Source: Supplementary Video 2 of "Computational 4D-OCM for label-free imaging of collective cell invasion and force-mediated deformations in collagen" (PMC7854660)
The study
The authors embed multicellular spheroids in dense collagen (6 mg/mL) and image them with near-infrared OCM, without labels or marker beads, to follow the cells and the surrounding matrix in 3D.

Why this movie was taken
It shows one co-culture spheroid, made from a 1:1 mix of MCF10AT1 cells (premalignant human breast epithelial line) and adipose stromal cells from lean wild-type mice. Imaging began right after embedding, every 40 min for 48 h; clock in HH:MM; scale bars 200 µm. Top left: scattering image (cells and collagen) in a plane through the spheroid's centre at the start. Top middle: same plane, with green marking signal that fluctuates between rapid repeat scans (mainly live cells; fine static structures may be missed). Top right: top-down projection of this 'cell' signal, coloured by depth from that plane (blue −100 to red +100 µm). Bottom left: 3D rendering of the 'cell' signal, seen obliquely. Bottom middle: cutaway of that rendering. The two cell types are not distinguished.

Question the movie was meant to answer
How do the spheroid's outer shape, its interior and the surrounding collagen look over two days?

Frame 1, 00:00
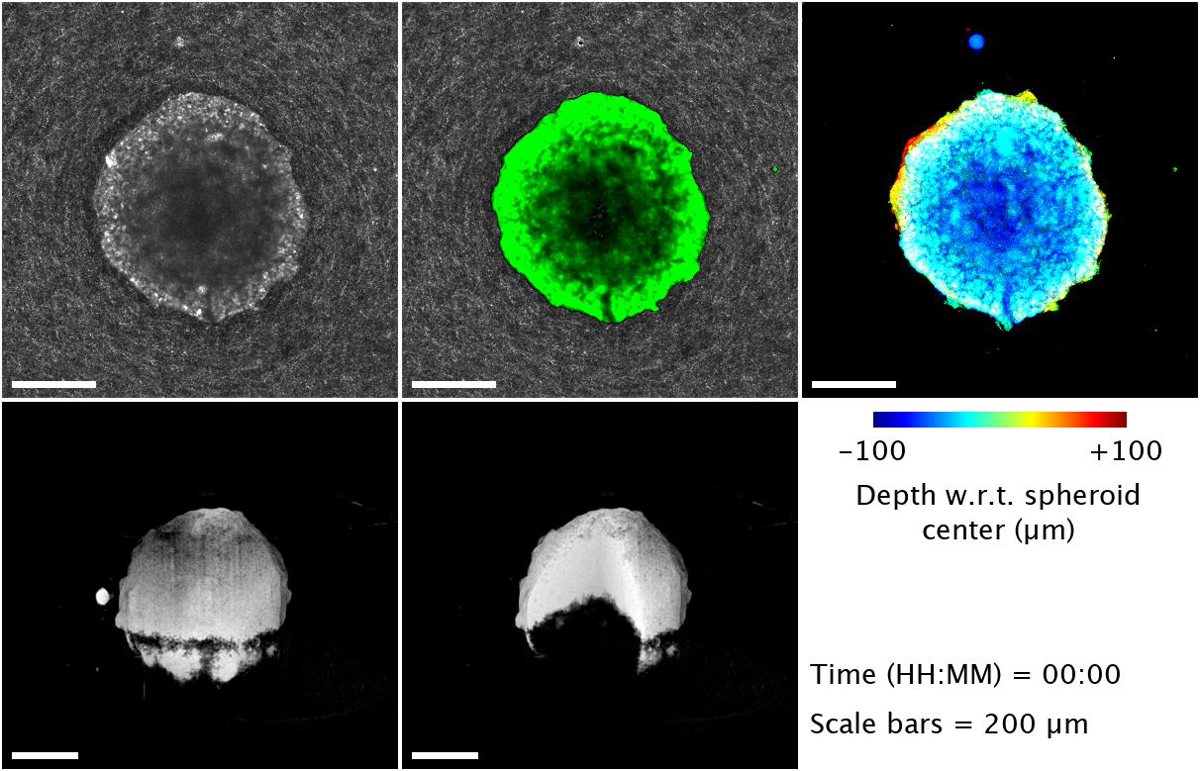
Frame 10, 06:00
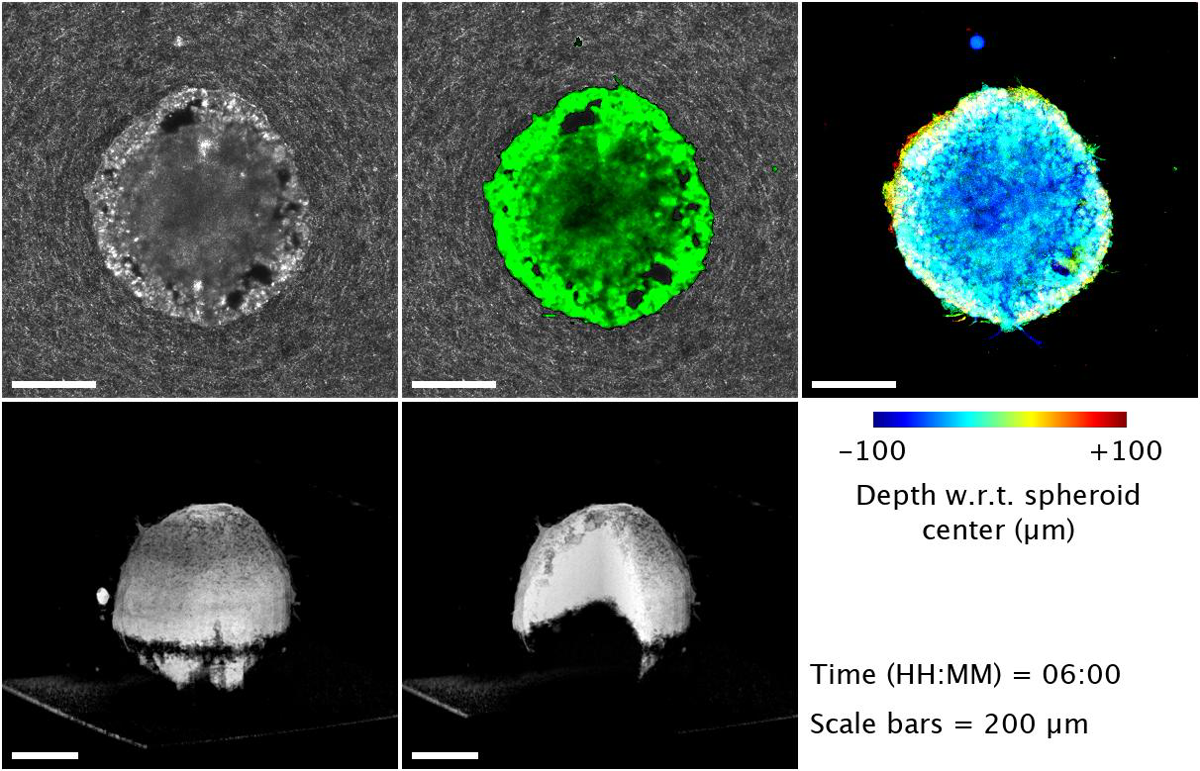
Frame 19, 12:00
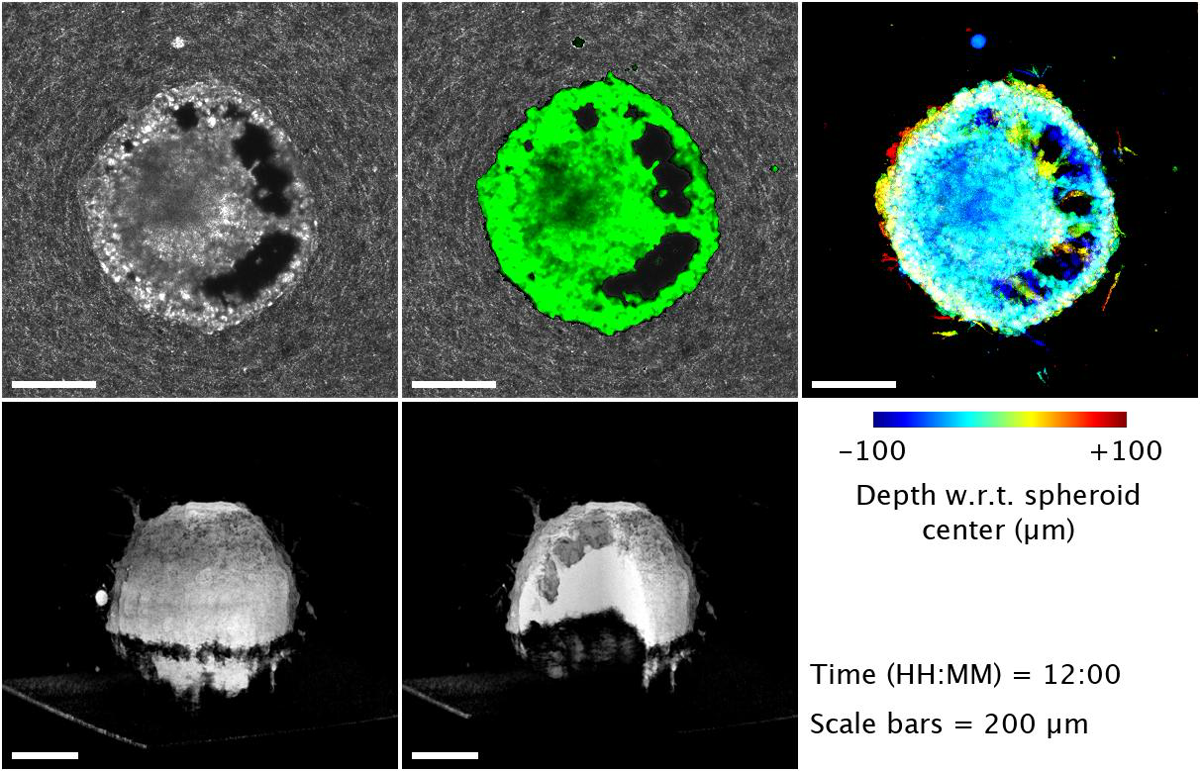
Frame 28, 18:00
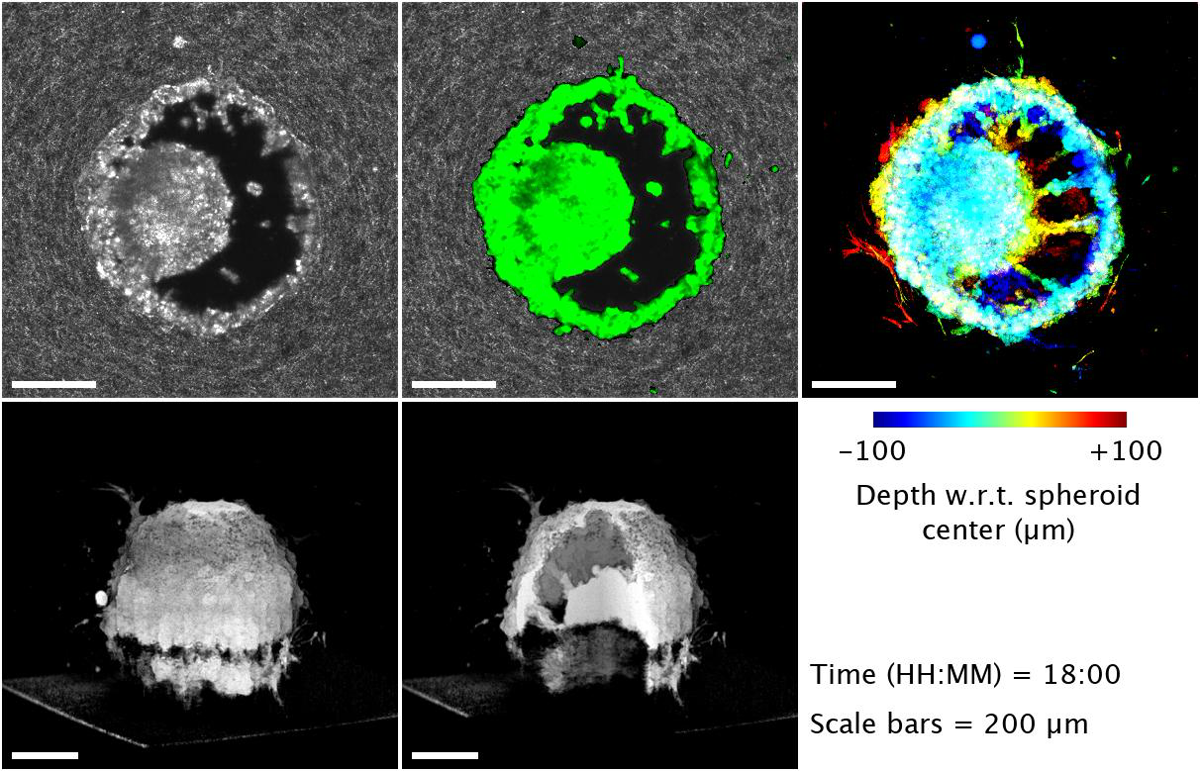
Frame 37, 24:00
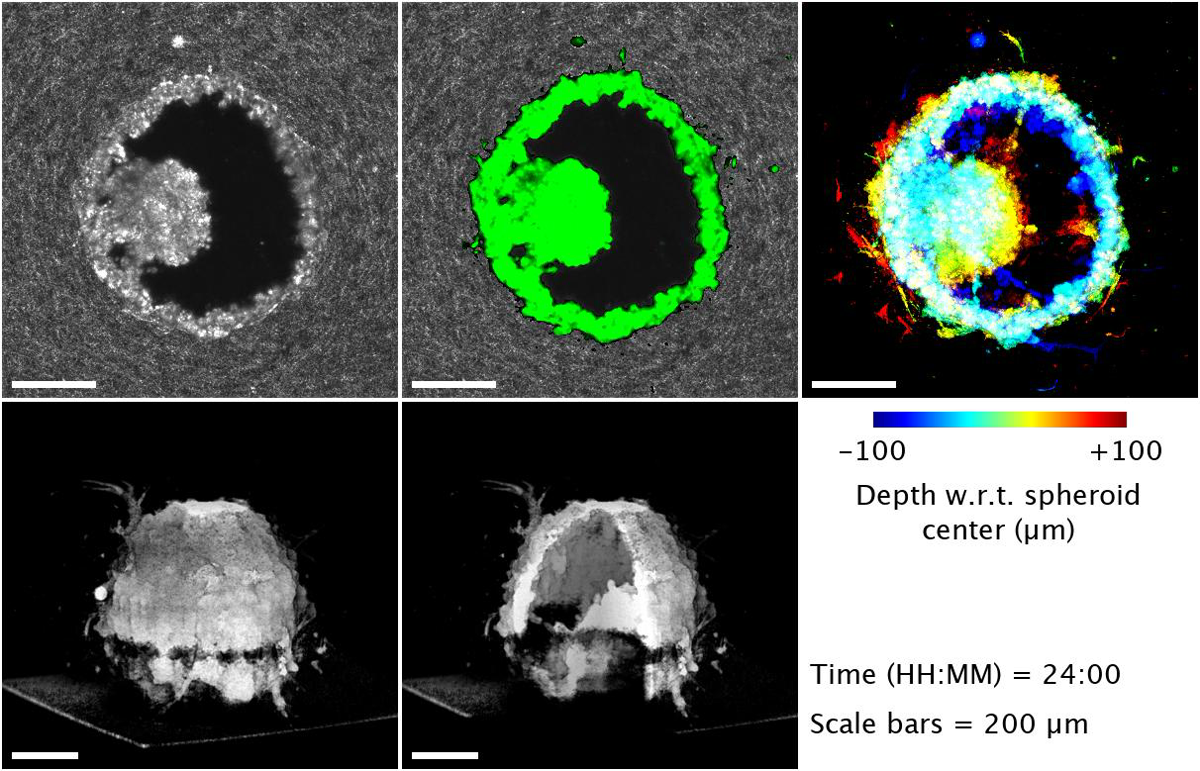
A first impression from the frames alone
A solid spheroid delaminates into a cohesive ball and a gel-anchored shell. The frames show separate gaps opening inside the live rim, fusing into crescents and then into one cavity, while the inner mass changes from a ragged to a smooth convex face. Invasion assays usually show a spheroid shedding cells outward or growing a dead centre. Here a living core detaches inside a living shell. Inference: core cohesion and contractility compete with shell-collagen adhesion, so the tissue tears along a weak surface. Sorting of epithelial from stromal cells, or fluid secretion, could also set that surface.

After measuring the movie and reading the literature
Solid cell ball splits into core and shell
Within hours of being placed in collagen, a mixed ball of breast and fat-tissue cells opened separate gaps just inside its outer layer; these merged as the inner mass drew away from an outer shell left lining the gel, a separation the source paper already reports and whose cause remains untested.

What drives the split could not be tested: there is no inhibitor, force map, cell-type or death label, or epithelial-only movie, and tracking inside the core failed its control. What follows is what is seen.

A solid co-culture spheroid, 517 µm across, opened its first gap at 2.7 h and had five to nine separate gaps by 6-9 h, some 40-65 µm inside its edge. They fused into crescents and, by about 19 h, one cavity. The same detector found nothing in the gel, and the cutaway shows the split in 3D. Opening was not confined to the flank opposite the later attachment: early gaps also appeared near the top and on the left.

In 7 of 8 measurable sectors of this one spheroid, the core's face retreated more than twice as far as the shell's inner wall moved outward (91-178 µm against -2 to +18 µm); in the eighth both moved about equally. The wall itself was steady within 15 µm in only 4 of 8. By 12 h, gel 298-345 µm from the centre had moved -1.4 to +0.4 µm in all eight sectors, although the radius had grown 26 µm. That argues against inflation by pressure.

Some results go against a simple shrinking core. Until 16 h the cavity's area equals the outward growth of the spheroid, so in-plane cell area does not fall; cell area shifts from the opening side to the other. Outward spreading of the rim and sideways movement of the core therefore contribute, and flow out of the plane was not measured. Gel pulling was about 1 µm while gaps opened, so strong shell traction then is not shown. No dead band preceded the gaps in frames 1-4, but early core viability is hidden by attenuation. The core later moves deeper, which is upward in this inverted microscope, so sinking is unlikely (inference).

The full split occurs in 2 of 2 co-cultures and 0 of 2 fat-cell-only spheroids, but the latter are smaller and both form small peripheral voids. A need for two cell types is not established.

The source paper already says the core detached from the shell and moved along the depth axis, and shows it in Fig. 2; all four figures were opened. It gives no cause in the passages read. Other papers opened concern sorting, stromal defects and cavitation. What is left as new is a modest kinematic description from one spheroid.

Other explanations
1) Rim spreads outward and makes room (raised to about 0.25 as co-driver; about 0.05 alone). For: void area matches outline growth to 16 h. Against as sole cause: the inner wall follows outward by only -2 to +23 µm while the core face goes back 91-178 µm in 7 of 8 sectors; the rim thickens.

2) Fluid secretion or hydraulic opening (about 0.15). For: 5-9 gaps fuse into one; void matches outline growth. Against: gel not pushed out in 8 of 8 sectors by 12 h; gaps ragged and crossed by strands. Low-pressure filling is not excluded; untested.

3) Cell sorting sets the weak layer (about 0.5 as contributor, not exclusive). For: full split in 2 of 2 co-cultures, 0 of 2 ASC-only; the paper cites companion histology I could not open. Against its being necessary: small peripheral voids crossed by cells occur in 2 of 2 ASC-only spheroids. Composition is confounded with size (517 against about 310-325 µm), and there is no epithelial-only movie.

4) Poorly supplied or dying core (about 0.2 as contributor). For: large size; the core later fragments and leaves. Against: before opening, gap sites fluctuated at 205-214 against 196-202 in unopened ring of equal depth (frames 1-4), so no dead band seen. At frame 6 the sites read lower (185 against 201), when some gaps were already open. Early core viability is hidden by attenuation; later brightness shows motion, not life.

5) Artefact (drift, focus, display): below 0.02.

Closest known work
NEAREST, opened: PMC7854660, the source paper: same movie, core detaches from shell and leaves. Left as new: only the gap count and timing, face-by-face motion and area budget, in one spheroid.

PMC13684131 (opened, passages): tumour-fibroblast spheroids; more cohesive cells are expected in the core, and epithelial-like tumours promote a stromal core. Bears on a sorted weak layer; no tearing in collagen in the passages read.

PMC7892880 (opened, passages): stromal endometriosis spheroids on collagen leave a circular defect ringed by cells by about day 5; 1:1 epithelial co-cultures do not. Different geometry, opposite co-culture result.

PMC8358442 (opened, passages): solid ovarian spheroids gain a lumen, argued apoptosis-independent; no detached core in the passages read.

PMC10585335 (opened, no relevant passage found): stromal cells alter collagen deformation.

PMC8445475, PMC10656516 (abstracts only): microlumens coarsen into one cavity, hydraulically.

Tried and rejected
My first draft said the shell's inner wall stays put along the right flank; with 12 sectors this holds within 15 µm in only 4 of 8, so it was narrowed. It also treated the kept cell area as support for retraction; since void equals outline growth to 16 h, that counts against compaction. Gap detector in gel: no false positives. Dead band before opening: not found in frames 1-4. Pressure pushing gel out during opening: not found; an earlier wider-window fit gave a small outward term near the boundary, +1.6 µm at 12 h and +3.5 at 24 h, that its raw radial median did not show. Tracking inside the core failed its control. A check µm values: wrong scale. Core area after about 28 h: picks up shell, not used. Video 4 void fraction is from a projection, so its timing is approximate.

